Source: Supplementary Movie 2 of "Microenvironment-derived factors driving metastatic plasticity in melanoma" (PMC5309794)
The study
The authors transplant a zebrafish melanoma cell line, ZMEL1-GFP, into recipient zebrafish and follow the cells by whole-animal imaging, to study the differentiation state of melanoma cells and how their surroundings influence it.

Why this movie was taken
It follows one adult recipient of the transparent casper strain after subcutaneous transplantation. By the general protocol, recipients are irradiated (30 Gy in total, before transplant) and 300,000-500,000 cells are injected into the ventral or dorsal skin; the site in this fish is not stated. ZMEL1-GFP cells carry human BRAF V600E and GFP, both driven by the melanocyte-specific mitfa promoter, and lack p53. Green is mitf-GFP, apparently overlaid on a brightfield image; dark melanin can be seen in brightfield. Single panel, side view of the fish. The printed label runs from Day 1 to Day 33 over 33 frames; whether each frame is a separate imaging day is not stated. No scale bar is given.

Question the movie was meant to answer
Where is the mitf-GFP signal in the fish, and do its extent and the brightfield appearance of the GFP-positive areas change over time?

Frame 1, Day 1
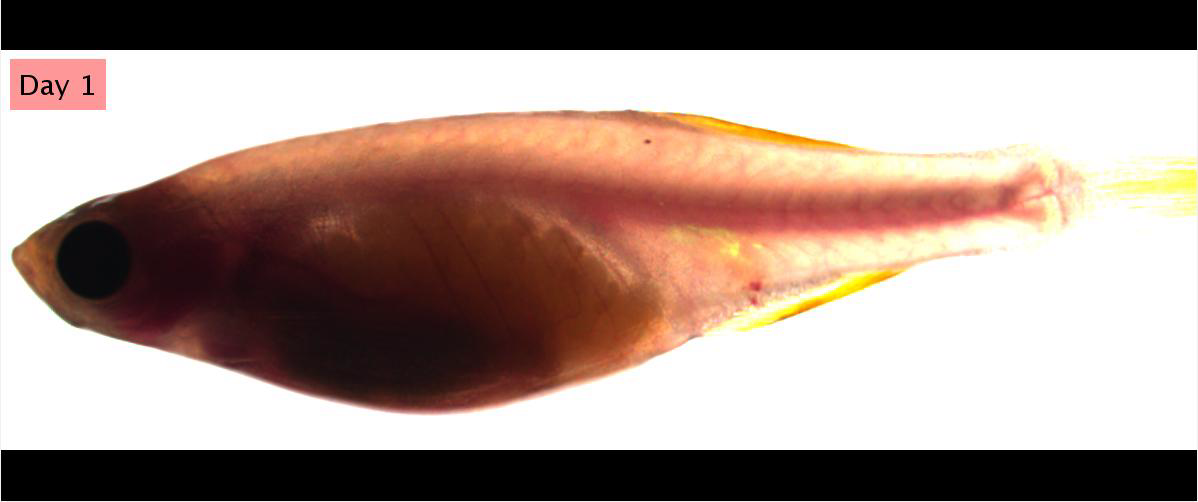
The system is a melanoma graft in an adult casper zebrafish. Casper fish lack skin melanophores and reflective iridophores, so muscle, spine and gut show through the body wall, while the retinal pigment epithelium keeps the eye black. Because the host makes almost no melanin of its own in the skin, new dark pigment there would most likely come from the graft. ZMEL1 cells proliferate under BRAF V600E signalling without the p53 brake, and irradiation of the host should blunt immune rejection. Their mitfa promoter drives GFP, so signal reports living cells in the melanocyte lineage; melanin reports the later step, when such cells differentiate and make pigment. The movie asks whether the cells grow, spread and pigment as they meet host tissue.

At Day 1 the graft appears small and local. Faint, patchy mitf-GFP lies in the flank just behind the abdominal cavity, between the spine and the anal fin, probably the deposited cells near the injection site. They show no obvious melanin. Two red spots by the anal fin base may be small bleeds from the needle. A lone dark speck below the dorsal fin has no evident GFP and its origin is unclear. The yellow fins probably reflect host xanthophores, so I do not count them as tumour.

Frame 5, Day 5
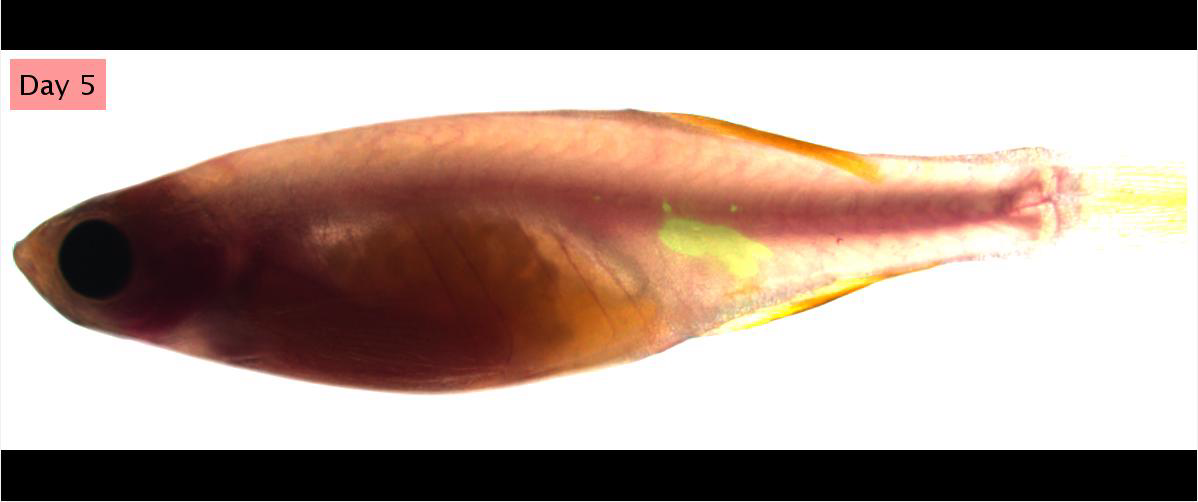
The graft has taken and is expanding in place. The faint, broken mitf-GFP signal of Days 1 and 2 becomes a clear patch by Day 3, then widens and fills in through Day 5 into a nearly continuous mass behind the abdominal cavity, below the spine. Proliferation driven by BRAF V600E without p53 is the likely main cause, though higher GFP per cell or local spreading could add to it. From Day 3, tiny GFP spots also sit just dorsal to the mass, near the spine. They may be cells that moved out, or injected cells that only now are numerous enough to detect; I would not call them metastases.

The mass stays free of obvious melanin, so these cells run the mitfa promoter without visible pigmentation. Abdominal darkness rises and falls between days and rounded, egg-like bodies show through, so it reflects host contents, probably a female's ovary and gut, rather than tumour. The speck below the dorsal fin is gone by Day 2 and was probably not graft.

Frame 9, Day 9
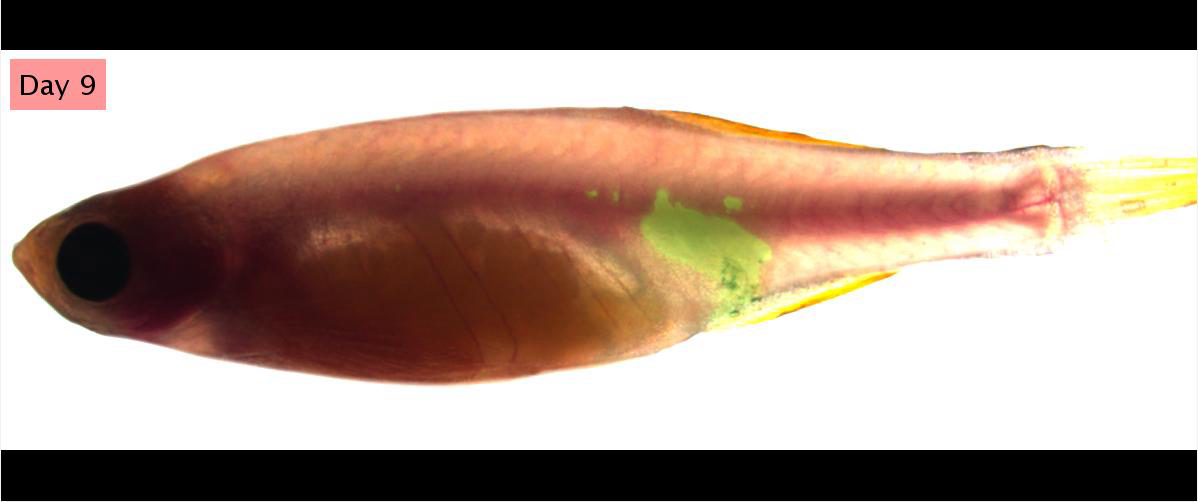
The graft keeps expanding, and much of it now seems to be differentiating. The mitf-GFP mass thickens below the spine and extends ventrally toward the anal fin base, so growth, local invasion or both are adding tumour area. In this ventral part, sharp dark flecks are suggested by Day 7, distinct by Day 8 and denser by Day 9. The upper mass looks clear here because GFP is added over it, but the light passing through it also falls by about 15% from Day 7 to 9. Supplementary Movie 1, apparently the other flank of the same fish, shows flecks there by Day 7 and a nearly continuous dark patch by Day 9. Melanin made by the graft is the likeliest source, since casper skin lacks melanophores, so pigment synthesis probably starts in both parts at about the same time, lying deeper or toward the far flank in the upper one.

The spots near the spine enlarge, and those forward of the mass become clearer. A tiny GFP speck much farther forward, above the abdominal cavity, is barely visible at Day 8 and clear at Day 9. It may be an early distant colony, but its depth and its route, through vessels or tissue, are unresolved.

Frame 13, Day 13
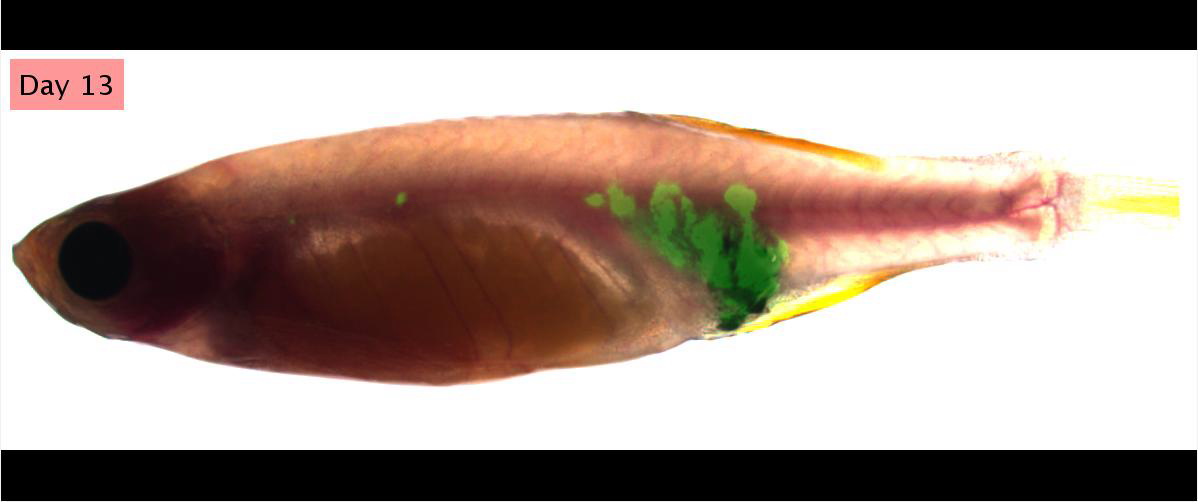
The graft is now darkening through most of its thickness while its edges keep growing. Dense ventral flecks at Day 10 become a dark posterior half by Day 11, and by Day 13 dark streaks run up toward the spine between GFP-bright lobes. The GFP-bright upper mass darkens too: light passing through it falls by more than half from Day 9 to 13, although the added GFP hides this, and in Supplementary Movie 1, apparently the other flank, it is already black. The cumulative spread favours melanin over old blood, though thicker tumour also blocks light. What looks like a front moving up from the belly is therefore probably pigment becoming visible on this side of a tumour that darkens in several places. Melanin also absorbs GFP light, so the darkest gaps need not lack living cells.

The satellites near the spine stay mostly clear but enlarge; the posterior one connects with the mass by Day 12, and the forward pair thickens, especially by Day 13. Growth of small, younger deposits before pigmentation would fit this.

The far-forward speck enlarges, strengthening the case for a distant colony. A fainter speck still nearer the head, hinted at Day 11, is distinct by Day 13.

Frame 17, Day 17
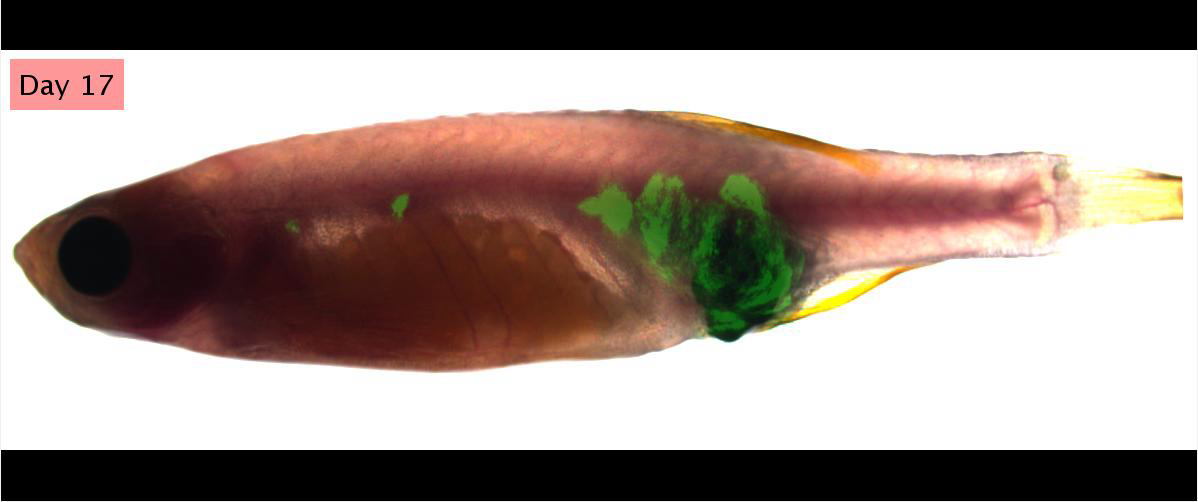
The graft is becoming a thick, pigmented tumour. In the main mass, the dark streak between GFP-bright lobes widens through Days 15 and 16 into a broad dark core by Day 17, leaving mitf-GFP in patches and curved bands; the GFP-positive share of the light-blocking area falls from about 94% at Day 13 to 61%. More cells are probably making melanin, which also hides their GFP. Lower mitfa activity or cell death in a poorly supplied centre could contribute. Almost no light passes even under the remaining GFP-bright bands of the main mass, so GFP there does not mark tissue free of pigment. The ventral end bulges past the body outline near the anal fin base, supporting real growth in thickness.

Fine dark flecks also spread through the middle lobe from about Day 15. The forward satellites fuse into one larger, evenly GFP-bright deposit, as expansion of neighbouring colonies would predict. It shows no sharp melanin on this flank, but the light through it dips, and Supplementary Movie 1, apparently the other flank, shows a dark spot near its front end at Day 17.

The far-forward colony enlarges, and the speck nearer the head strengthens, so it is probably a second distant deposit; its route remains unknown. A small dark spot appears at the tail fin base at Day 17, of uncertain origin.

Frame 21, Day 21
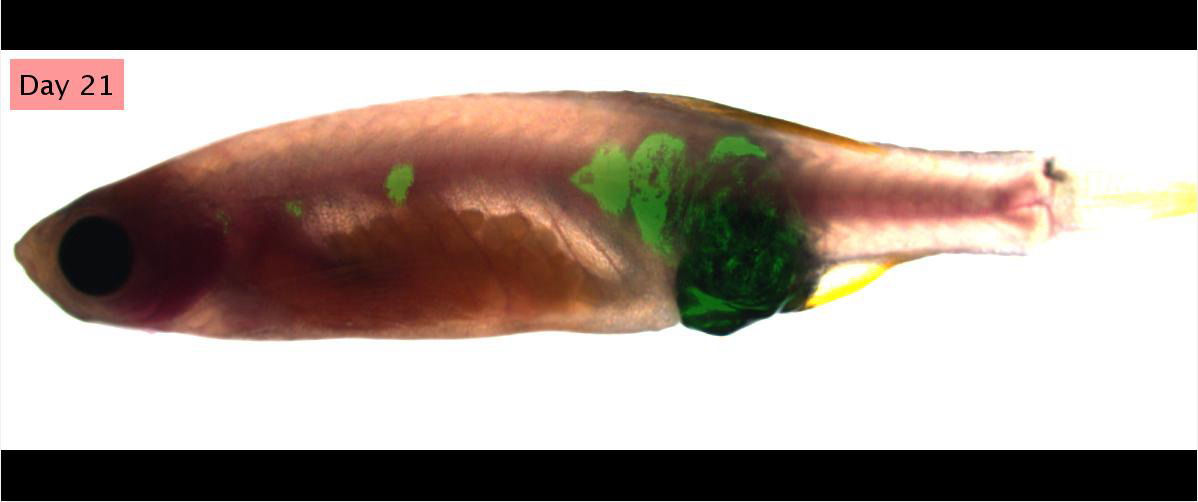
The main tumour is now a bulky, heavily pigmented mass, and its dark zone is advancing into the lobes above it. Near the anal fin base it protrudes further below the body wall at Day 21, while mitf-GFP inside it breaks into thin dim strands, now over only about 40% of the light-blocking area, probably because melanin and tumour thickness hide the signal; lower mitfa activity or cell death remain possible. The posterior lobe at the spine, still broad and bright at Day 20, is reduced to a dorsal cap at Day 21, with dark tissue below it and reaching toward the dorsal fin.

The forward satellite expands until it abuts the middle lobe, with little sharp pigment on this flank. The far-forward colony nearly triples in area from Day 17 and also looks clear here. Yet Supplementary Movie 1, apparently the other flank, shows dark tissue at the colony's position, faint at Day 19 and distinct by Day 21. The colony is therefore probably starting to pigment on its far side or in its depth, repeating the lag between growth and melanin.

The second distant deposit persists, and a cluster of faint GFP specks behind the gill region, first visible at Day 18, remains at Day 21. The tail-base dark spot enlarges from Day 17 to 20 with no evident GFP; its origin is uncertain.

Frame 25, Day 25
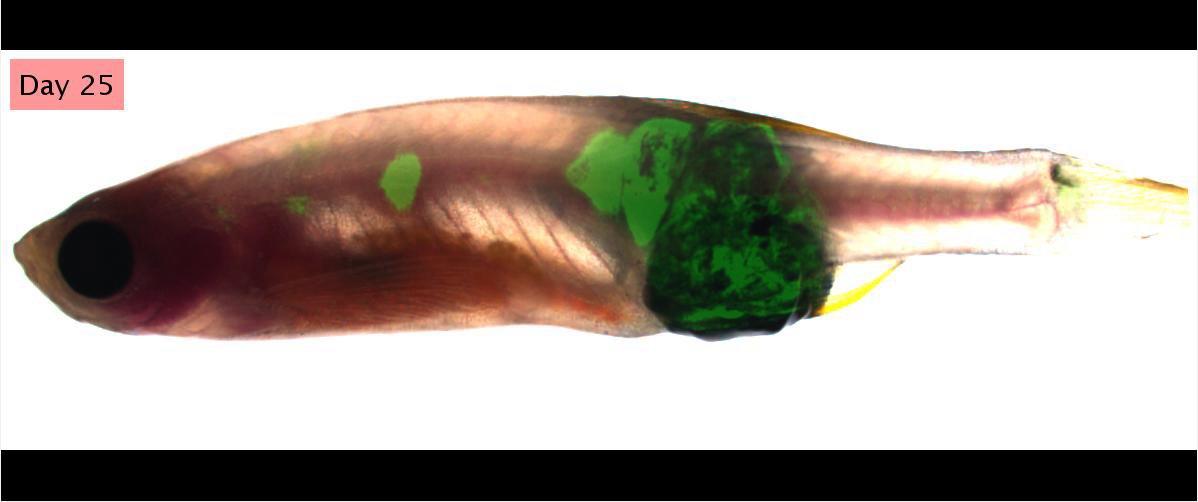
The main tumour is still growing, and mitf-GFP-bright tissue is re-emerging over its dark body. A GFP patch appears there by Day 22 and broadens through Day 25, as the mass extends forward and tailward; the GFP-positive share of the light-blocking area rises from about 38% to 63% while that area nearly doubles. Almost no light passes beneath these patches, so the pigmented tumour has not cleared. Probably mitfa-active cells are expanding near the surface, above or beside melanin that would otherwise hide them; whether they are less pigmented is not shown. At least part of this dark region keeps living cells, though death deeper down remains possible.

Darkening also climbs the posterior lobe: its GFP cap breaks into a thin rim by Day 25, with dark tissue nearly at the dorsal fin base. Flecks in the middle lobe merge into small patches. Sparse flecks mark the front edge of the forward satellite, and the light through it keeps falling.

The far-forward colony more than doubles in area, with few visible flecks on this flank, while the dark tissue at its position in Supplementary Movie 1 also grows. The second deposit and the GFP specks behind the gill persist, and faint GFP appears dorsal to the second deposit. Weak GFP now surrounds the dark tail-base spot, making a pigmented metastasis plausible, but the fin also looks brighter that day, so this needs confirmation.

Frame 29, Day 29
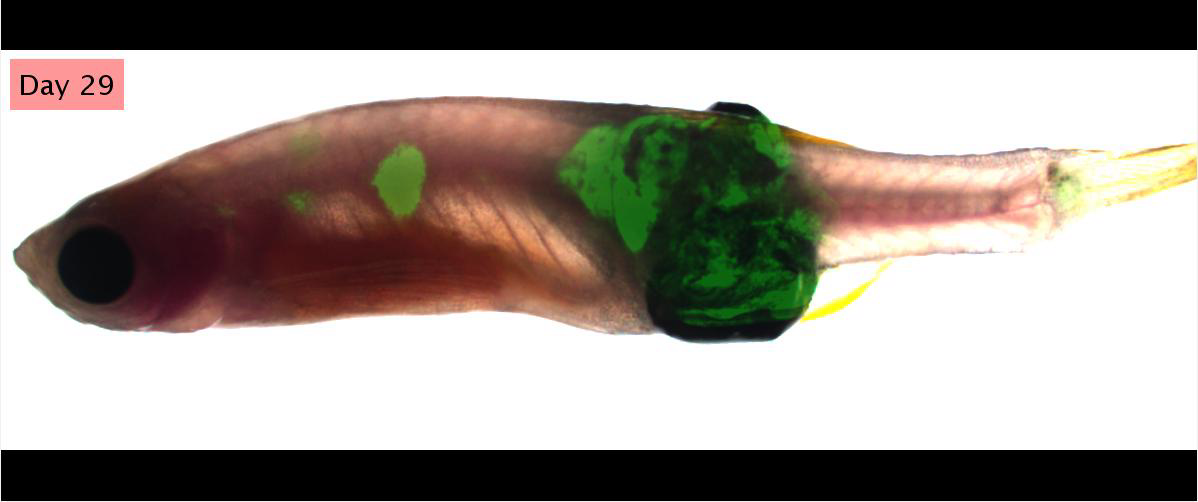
The main tumour has now expanded through its full height and bulges at the back as well as the belly. A dark nodule barely lifts the dorsal outline by the dorsal fin at Day 27, is obvious at Day 28 and is larger at Day 29. GFP reaches only its tailward foot, so most of it is probably heavily pigmented tumour pushing out the body wall. Supplementary Movie 1, apparently the other flank, shows a black bulge at the same place by Day 27, so its abrupt appearance here may partly reflect tilt revealing growth on that side.

Pigmented or thicker tissue outpaces surface GFP in this interval: the light-blocking area grows by about a quarter while total GFP area hardly changes. Even so, the thin tailward rim of the posterior lobe broadens again, and a small GFP patch below it, at the tailward edge, persists and enlarges from Day 26. Dark flecks spread over more of the forward satellite, and little light now passes through it, repeating the lag between growth and pigmentation.

The far-forward colony enlarges by about half; it still looks nearly clear on this flank, but its position is clearly dark in Movie 1. Faint GFP dorsal to the second deposit persists. GFP at the tail base is clearer by Day 29, strengthening the case for a metastasis there, although its dark spot now looks smaller and more broken.

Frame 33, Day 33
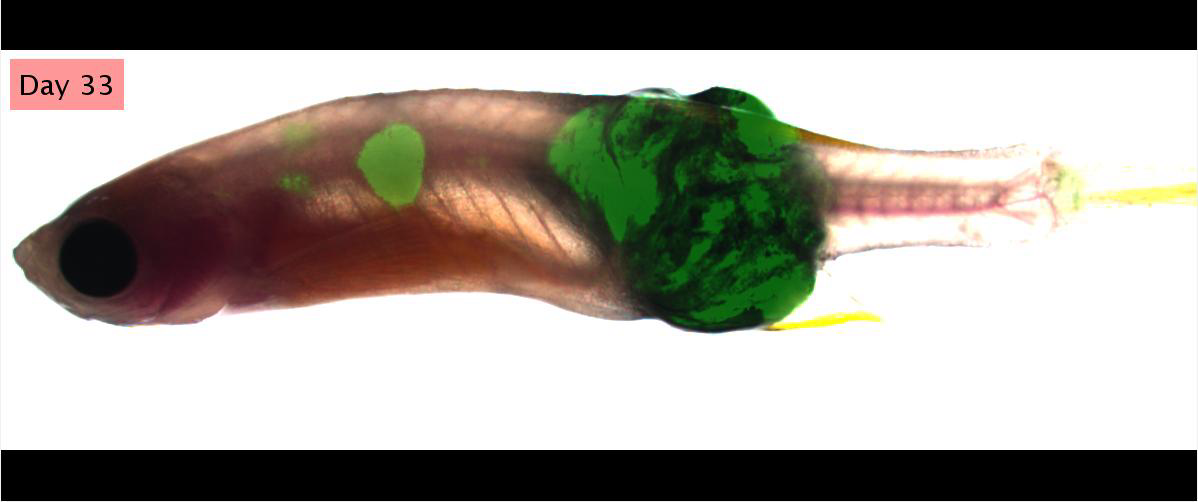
The tumour is still growing, and mitf-GFP-bright tissue now spreads over more of its pigmented body, from about 54% of the light-blocking area at Day 29 to 69% at Day 33. The dorsal nodule enlarges and GFP covers much of its tailward face from Day 30, so it contains living, mitfa-active melanoma. A paler bump forms ahead of it by Day 31; Supplementary Movie 1, apparently the other flank, shows a second black bulge there by Day 32, so it probably also overlies tumour.

In the main mass, GFP patches broaden and reach the ventral margin by Day 33, narrowing the dark rim there. Mitfa-active cells are probably expanding near the surface, though a brighter exposure or changed tilt could contribute. This is not a loss of pigment: the light-blocking area still grows, and the light passing through the joined forward satellite and middle lobe falls further, although that sheet looks broadly GFP-bright.

The far-forward colony enlarges and looks almost unpigmented on this flank, but it passes about 20% less light than the tissue beside it, and in Movie 1 its position passes only about half. It is therefore probably pigmented deeper or toward the other flank. The deposit dorsal to the second one strengthens. At the tail base GFP persists faintly while the dark spot fades, weakening the case for a pigmented metastasis.

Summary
This melanoma graft grows, spreads and pigments in a host whose skin makes almost no melanin. BRAF V600E signalling without p53 probably drives proliferation; mitf-GFP reports melanocyte-lineage activity, and dark pigment probably reports later differentiation. Faint GFP behind the abdominal cavity at Day 1 becomes a nearly continuous mass by Day 5. Dark flecks appear ventrally around Days 7-9. The upper mass darkens over the same days, hidden here by GFP but visible in Supplementary Movie 1, apparently the other flank of the same fish. A light-blocking core forms by Day 17 and reaches toward the dorsal fin by Day 25. From Day 22, GFP-bright tissue broadens again over the dark mass, probably as mitfa-active cells expand near the surface. The tumour bulges ventrally from about Day 17 and dorsally by Day 28. Satellites near the spine merge into the mass. A far-forward deposit, first seen at Days 8-9, grows through Day 33; a second, nearer the head, is distinct by Day 13, and faint specks lie behind the gill from Day 18. Their route of spread is unresolved.

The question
The movie answers the question partly. It clearly locates mitf-GFP in the posterior flank (Days 1-9), near-spine satellites, and separate forward deposits (Days 17-33); tail-base signal is weak and uncertain. GFP-positive area grows greatly overall, while the main mass changes from unpigmented at Day 5 to flecked at Day 9, dark-cored at Day 17 and almost fully light-blocking at Days 25-33, with GFP-bright patches over it. GFP is added over the brightfield and hides darkness beneath it, so a GFP-bright area need not be unpigmented: by Day 33 about 84% of the main GFP area lies over nearly opaque tissue. Conversely, melanin and thickness can hide GFP, so dim areas need not mean lower mitfa activity. One fish cannot establish cell fate or generality.

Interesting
First, the far-forward colony looks almost unpigmented on this flank, yet Supplementary Movie 1 shows dark tissue at its position from about Day 19, clear by Day 21. It seems to pigment some 11-13 days after GFP first appears there, against about 6 days for the main mass. A threshold in cell number or density, or local host signals, could set this lag. I am moderately confident, since flank and depth are inferred. Sections with melanin staining at matched colony sizes, and transplants of different cell numbers into both sites, would test it.

Second, GFP-bright patches re-emerge over the dark tumour from Day 22, from about 38% of the light-blocking area at Day 21 to 69% at Day 33. Light stays blocked beneath them, so loss of melanin is not shown. A surface layer of less pigmented cells may outgrow its neighbours, or mitfa activity may rise in cells near the surface. The change is clear, its cause is not. Multicolour lineage tracing with sections and proliferation staining would separate these.

Third, the host's abdomen shrinks in depth from about 29% of body length at Day 1 to 23% at Day 25 and 21% at Day 33, and its back looks arched by Day 33. Tumour-related wasting is possible, but egg loss, irradiation, reduced feeding or posture could explain it. My confidence is low; weighed, irradiated hosts without tumours, followed by histology, would test it.

